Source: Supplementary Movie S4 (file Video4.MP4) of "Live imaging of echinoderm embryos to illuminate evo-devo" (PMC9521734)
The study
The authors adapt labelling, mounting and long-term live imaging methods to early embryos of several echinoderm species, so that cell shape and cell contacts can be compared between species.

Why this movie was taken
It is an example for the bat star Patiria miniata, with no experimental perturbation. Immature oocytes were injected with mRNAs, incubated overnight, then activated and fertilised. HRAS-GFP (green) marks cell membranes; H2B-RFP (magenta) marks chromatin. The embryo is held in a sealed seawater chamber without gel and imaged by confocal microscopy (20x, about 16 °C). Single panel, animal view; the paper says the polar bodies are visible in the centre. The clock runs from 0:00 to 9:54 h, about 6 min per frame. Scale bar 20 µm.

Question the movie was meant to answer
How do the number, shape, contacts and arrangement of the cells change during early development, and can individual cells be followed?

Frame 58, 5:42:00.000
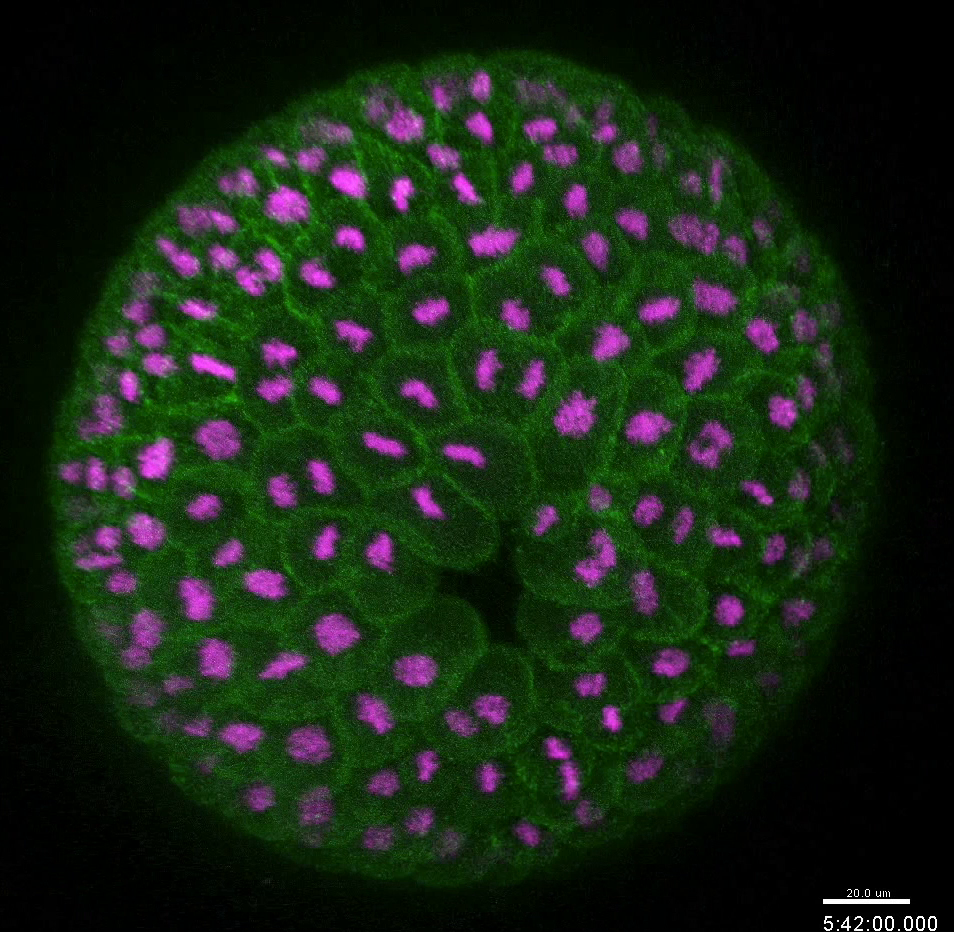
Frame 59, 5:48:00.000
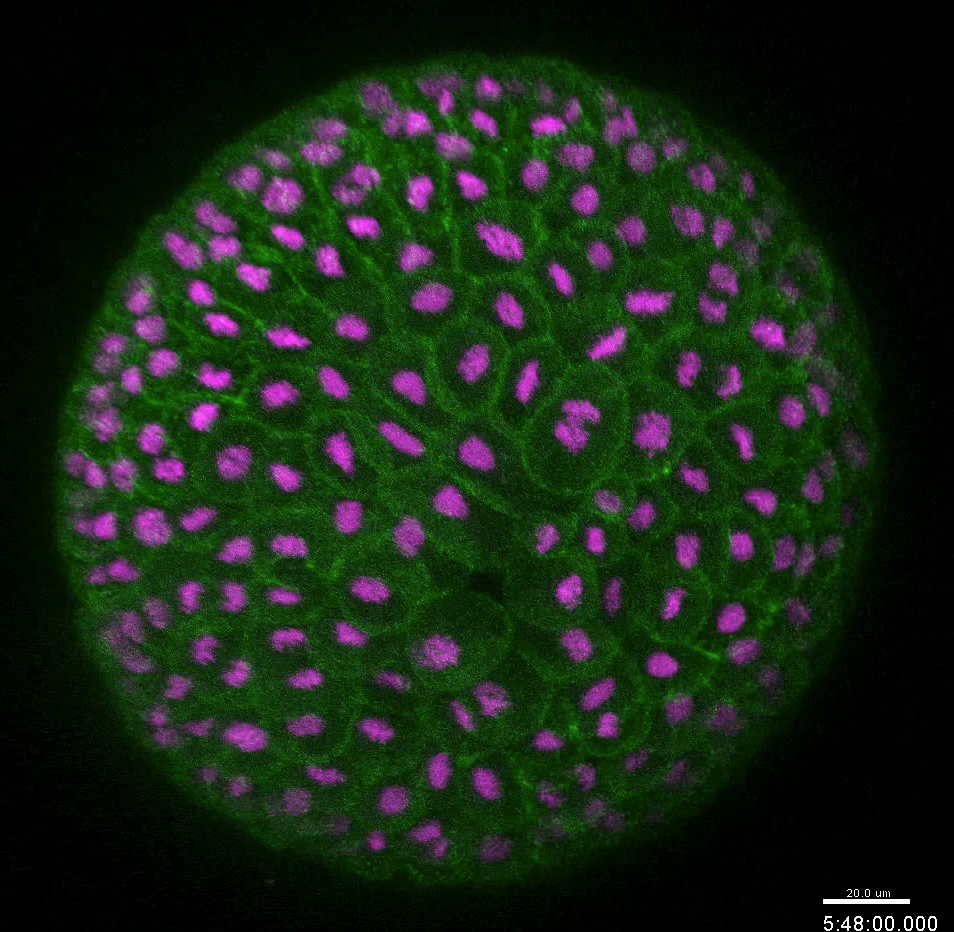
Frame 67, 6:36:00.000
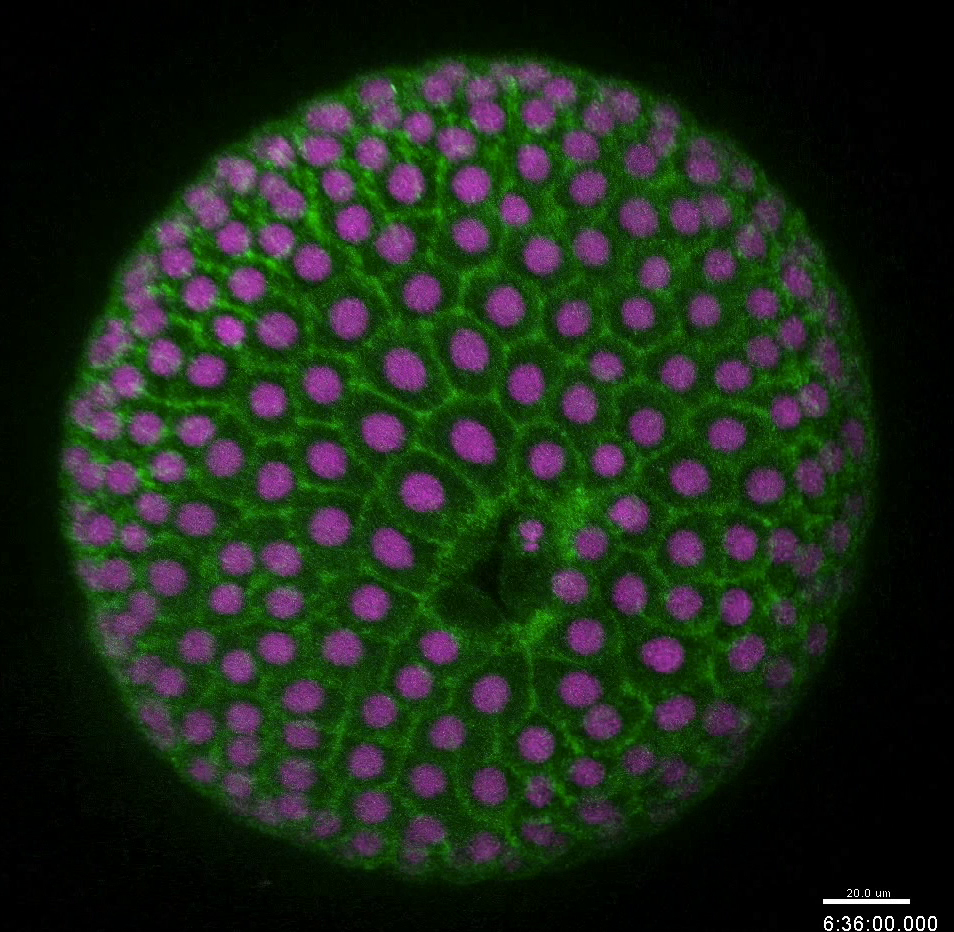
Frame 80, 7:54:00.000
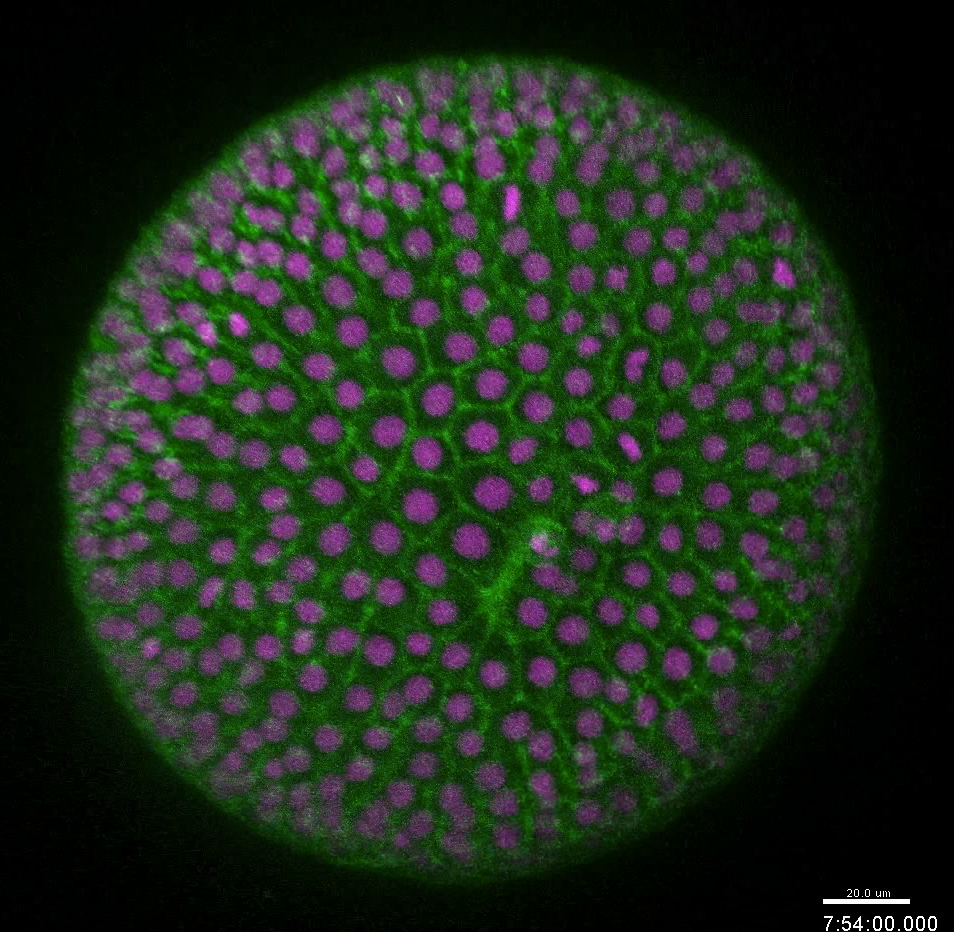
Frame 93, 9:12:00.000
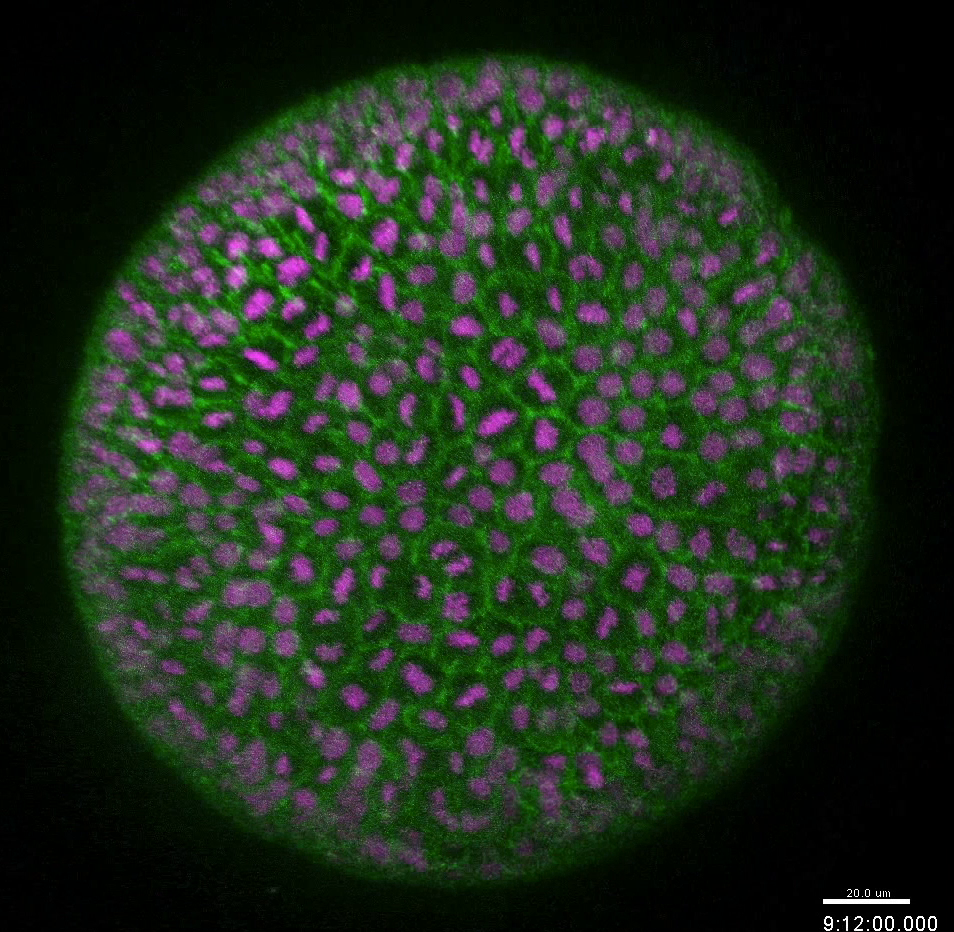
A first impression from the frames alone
A sharp cell-cycle boundary between adjacent cells: one large polar cell stays in interphase while its large neighbours divide. At 7:00 several large polar cells are in metaphase, but a neighbouring cell of similar size keeps a smooth nucleus. An apparently identical cell at the same position is still in interphase at 7:18, with a large pale nucleus, and shows a prometaphase rosette at 7:36. That is a delay of roughly 30 minutes. A pure size or nuclear-to-cytoplasmic rule predicts that a large cell divides early. A signal spreading smoothly between contacting cells predicts a gradual delay. A step between neighbours instead suggests a boundary between lineages or between inherited cytoplasmic territories. The frames show the timing; the cause is inferred.

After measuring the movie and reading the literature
A smaller cell divides after its larger neighbour
In one bat star embryo a cell beside the polar bodies enters division 42 minutes after a touching neighbour; it is smaller than that neighbour, which goes with about half to two-thirds of the gap, but it and one cell beside it are still about 15-20 minutes later than most cells of their size, for reasons this movie cannot show.

What cannot be tested comes first: there is one embryo, no z-stack and no perturbation, and the other sea star movie ends too early. Causes below are therefore inferred.

The lag is real. Cell A keeps a smooth nucleus until frame 74, is condensed by 75 and separates by 78; the touching cell N95 condenses at 68 and is in anaphase at 70. The pale nucleus at 7:18 and the ring at 7:36 are one cell. The lag is 42 minutes at mitotic entry and 48 at anaphase.

The premise of equal size fails. At the same time A's nucleus covers 902 pixels against 1462, and its outline is 71 pixels wide against 91. The first reader compared a nucleus that had longer to grow. In 45 reference cells, nuclear area explains 67% of the variance in entry time, and N95 fits that line. Depending on the proxy, 3.6 to 4.5 of the 7 frames go with size. A's mother also divided two frames later, though this overlaps with size and a growth covariate did not shrink the remainder.

Size is not the whole story. Of 22 cells with nuclei like A's, 21 enter earlier; of 14 like B, the late cell beside A, all 14 do. Only 1 of 45 reference cells is as late for its size as A, and none as late as B. The residual is 2.4 to 3.1 frames with the best proxy, and larger with greatest nuclear area. Residuals cluster in space.

A boundary between clones does not fit well. A and B each enter later than their own sister, by 2 and 4 frames, while N95 and its sister agree (three pairs followed). Their mothers were barely late. Most neighbours, 97 of 110 pairs, differ by three frames or fewer; four of the six largest steps involve A or B. So the field is graded with a local step around two cells. Both face the opening and polar bodies, but other rim cells are early or on time, and cells tilted at the rim are where flat images measure size worst.

The source paper shows this movie as a tracking example; in its figures, all opened, and the passages read I found no division timing. The nearest paper describes mitotic waves in this species at these stages; size-dependent and size-independent cycle lengths are known in worm.

Conclusion: a real lag, misjudged in size, at least half of it consistent with a size-ordered wave, with a 15-20 minute remainder in two cells that only 3D volumes from several embryos could explain.

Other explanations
Lineage boundary (0.1). For: A and B are adjacent and late; size residuals cluster (Moran's I 0.225, p=0.008; 0.146, p=0.05 without A and B). Against: three sister pairs were followed; A/85 differ by 2 frames and B/90 by 4, so timing splits within families, while N95/109 agree (0). Both mothers were only +0.6 frame late for size (SD 0.8; a weak fit, n=26, p=0.06, which includes polar-body-like objects).
Cytoplasm or surface inherited only by the daughters facing the opening (0.15 for the residual): fits 2 of 2 late cells and not excluded. A's sister is also late for size by +1.65, which weakens a purely one-sided effect.
Polar-body or opening effect (0.15 for the residual): A and B face the opening, and rim cell 112 is +2.1; but rim cell 120 is -1.2, and N95 and 109, which also border the opening, are on time (+0.3, -0.5).
Signal spreading between cells: not excluded; graded neighbour differences are also what a size gradient gives.
Tracking error: unlikely for A (largest step about 12 px from f66 to f77).
2D size error at a tilted rim (0.4 for the residual): A's watershed area (5268 px) is inflated by the opening and gives +4.9. The different proxies disagree, so this is plausible but untested.

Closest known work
Nearest: PMC11112164 (opened in passages), same species and lab: mitotic waves between the 128- and 512-cell stages and late closure of the animal-pole opening; its Fig S5 on synchrony was not seen. Differs: no per-cell size-timing relation in the passages read.
PMC9380389 (opened in passages): consistent unequal cell volumes at the 16-cell stage in P. miniata; no timing in what I read.
PMC4309120 (opened in passages): cycle duration falls with cell volume in C. elegans and, as it cites, in Xenopus; some lineages are not size-dependent, so a size-independent delay is itself of a known kind.
PMC3131289 (opened in passages): medaka, unequal volumes and metasynchronous waves.
Left as new: only the per-cell correlation in one sea star embryo and the unexplained residual in two cells.

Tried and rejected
Watershed apical area as size for A (inflated by the opening). Automatic birth times (mostly missing; births of A, B and N95 read by eye). Growth f61-66 as a phase covariate: no improvement (R2 0.67). Greatest nuclear area: fits worse (R2 0.59) and makes A and B look more anomalous, +3.4 and +6.3; B's value includes an overlapping nucleus. Tracks 116 (polar body), 129 (overlap) and 34 (suspect) dropped; the first neighbour count (113 pairs) included 34 and an uncorrected time for B and is replaced by 110 pairs. Not run: sister differences for all families, the next cycle of A's daughters, 3D volume. Searches for a closer starfish paper found none.

